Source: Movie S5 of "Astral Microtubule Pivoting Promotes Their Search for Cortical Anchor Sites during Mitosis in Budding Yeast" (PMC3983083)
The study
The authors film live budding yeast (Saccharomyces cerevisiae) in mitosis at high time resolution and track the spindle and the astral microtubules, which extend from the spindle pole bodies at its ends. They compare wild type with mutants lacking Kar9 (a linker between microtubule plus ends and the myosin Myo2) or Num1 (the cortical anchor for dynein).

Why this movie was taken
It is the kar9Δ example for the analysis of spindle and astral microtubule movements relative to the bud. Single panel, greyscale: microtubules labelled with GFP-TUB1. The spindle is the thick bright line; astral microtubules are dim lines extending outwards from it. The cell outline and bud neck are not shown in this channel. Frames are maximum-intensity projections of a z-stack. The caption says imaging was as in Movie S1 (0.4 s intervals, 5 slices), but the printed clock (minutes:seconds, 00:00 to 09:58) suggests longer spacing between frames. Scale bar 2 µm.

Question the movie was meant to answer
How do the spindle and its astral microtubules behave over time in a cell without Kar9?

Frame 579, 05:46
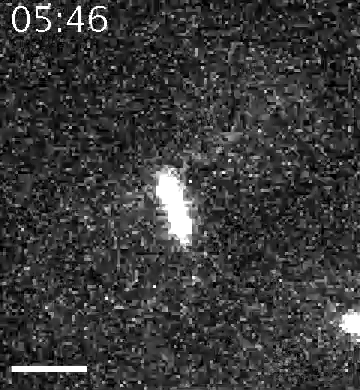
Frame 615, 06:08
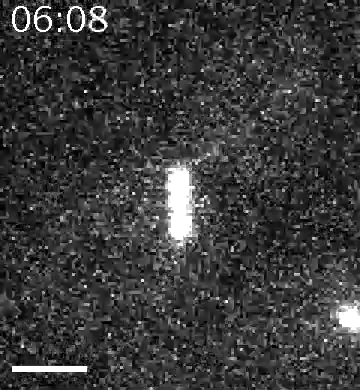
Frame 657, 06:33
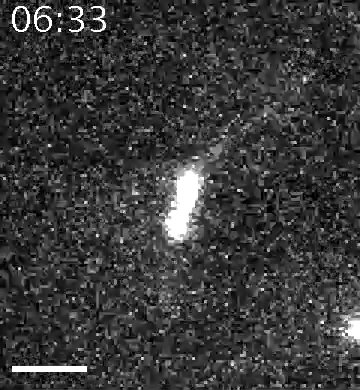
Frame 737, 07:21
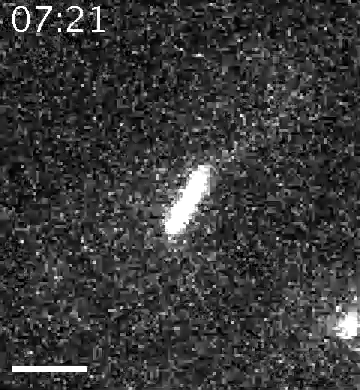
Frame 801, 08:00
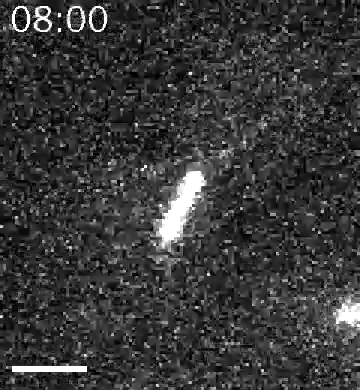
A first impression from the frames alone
Large realignment without Kar9 while the bud microtubule shortens against a nearly fixed tip. Seen: between about 05:57 and 07:37 the spindle turns about 50 degrees into the mother-bud axis. Over roughly the same time the bud track goes from about 4.5 to 3.6 µm while its visible tip stays near the far bud cortex and the pole approaches. The change is slow, about 0.6 µm per minute, and comes in steps (near 06:13 and 06:28) rather than one sweep. Established: kar9Δ cells rely on dynein, usually by sliding microtubules along the bud cortex. Inference: the geometry looks more like end-on capture with slow shortening than lateral sliding, and the slow, stepped pace suggests a weak or intermittently engaged force. Caveat: the tip is very faint after bleaching, so some shortening could be loss of detection.

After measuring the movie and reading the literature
Spindle swings as a bud microtubule shortens
In one yeast cell lacking Kar9, a long microtubule reached the far wall of the bud and, while its tip stayed near one spot, grew about a quarter shorter as the spindle swung about 50 degrees towards the bud; what pulled it was not labelled.

One event in one cell; nothing labels the motor or the plus end, and only 2D projections exist, so the mechanism is untested.

The movie is the authors' example of a Kar9-less cell whose microtubule stays in the bud without moving the spindle. Averaging neighbouring frames brings out the outlines of mother and bud and one long microtubule crossing the bud. The spindle first turns up to roughly 80° off axis. The bud microtubule lengthens and reaches the far rim between about 5:42 and 5:54.

From 5:57 to 7:37 the spindle turns 51.5° into the mother-bud axis, in two bursts with a pause between; the bud-side pole moves 1.1 µm and the other 0.7 µm. Meanwhile pole-to-tip length falls from 4.5 to 3.35 µm, at 0.69±0.06 µm/min, and until about f700 the tip stays within about 0.1 µm. A scan of 25 rim sites over seven minutes finds 11 high bins of 875; 10 lie at this contact site and its neighbours during f601-720. Simulated fading does not reproduce the shortening, and tilt would need more depth than the stack had. In the wild-type movie S4, tip and pole advance together instead.

Several results limit the story. Three other turns towards the axis, two before and one after, show no rim signal, so visible contact is not needed for turning. Turning continued at 7:30 after the site had emptied. After about f700 the microtubule bows and its contact shifts about 0.3 µm along the rim, which fits partial lateral contact. The loss of line fluorescence, which would argue against hidden polymer, is confounded by dimming of the shaft. No other movie shows a repeat (0 of 4).

The first reader's observation therefore holds. Their geometry, end-on holding with shortening, is the best reading of the first minute or more (about 60%), with sliding in depth the main rival (about 25%). Their weak or intermittent force is not tested. Dynein is an inference from the literature.

The source paper plots this cell only to 5:00 and does not describe the event. PMC6080947 already shows Num1- and dynein-dependent capture-shrinkage at the bud tip in kar9Δ cells that also lack ER tethers, and reports mostly sliding in plain kar9Δ cells. What remains is one measured example in a kar9Δ cell with a short spindle: a new case of a known kind, of modest interest.

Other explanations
1. Lateral sliding, surplus microtubule along the cortex in z. For: 86.7% of kar9Δ spindle corrections are sliding (PMC6080947); late bowing and rim shift. Against: no in-plane hook; tip/shaft brightness shows no steady rise (2.0, 2.7, 1.9, 2.2, 2.1, 3.3, 2.0, 1.6), though one value, f708, is high. About 25%.
2. Turning driven from elsewhere (mother side, relaxation, out-of-plane contacts), the bud microtubule shortening passively. For: a 17° turn had already occurred before rim contact, and 3 of 4 axis-ward turns lack rim signal. Against: the bud-side pole moves about 1.6 times as far, and the fastest phase follows contact. About 10%.
3. z tilt. Against: a 4.5 µm rod would need about 3 µm of depth, beyond the stated stack (at most 6 slices, 0.6 µm apart); spindle length stable. About 3%.
4. Bleaching. Against: tip still found near the rim while the pole moves; fading test. About 2%.

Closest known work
PMC6080947 (opened): nearest. kar9Δ spindle correction 86.7% sliding (n=30); scs2/22Δ kar9Δ 77.8% end-on capture-shrinkage at a bud-tip Num1 patch (n=63), needing dynein motor activity and Num1 anchoring; also seen in HU-arrested preanaphase scs2/22Δ kar9Δ cells. Same: end-on bud contact, plus end staying put, shortening with realignment. Different: SCS2/22 not stated as deleted here, short spindle, later reversal. The kar9Δ remainder (about 13%) probably includes this (inference). Left as new: one quantified kar9Δ event in a short spindle.
PMC6754230 (opened): shrinkage 2.0±1.4 µm/min.
Ten Hoopen 2012, Carminati & Stearns 1997, Adames & Cooper 2000, Laan 2012: only as cited in PMC6080947, not opened.

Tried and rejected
Rejected after checking: "contact-gated, reversible pull" (first draft). The rim scan confirms contact at one place and time (10 of 11 high bins) but 3 of 4 axis-ward turns lack it, and turning outlasts the site signal. The line-fluorescence argument was demoted because brightness per length also falls. Failed methods: threshold tip tracer; first S4 fit, locked on the spindle, redone with some later windows still failing; S2 fits too noisy. Tip fits after about f800 in S5 unusable. Paper text was opened at a check, before the control movies were measured.

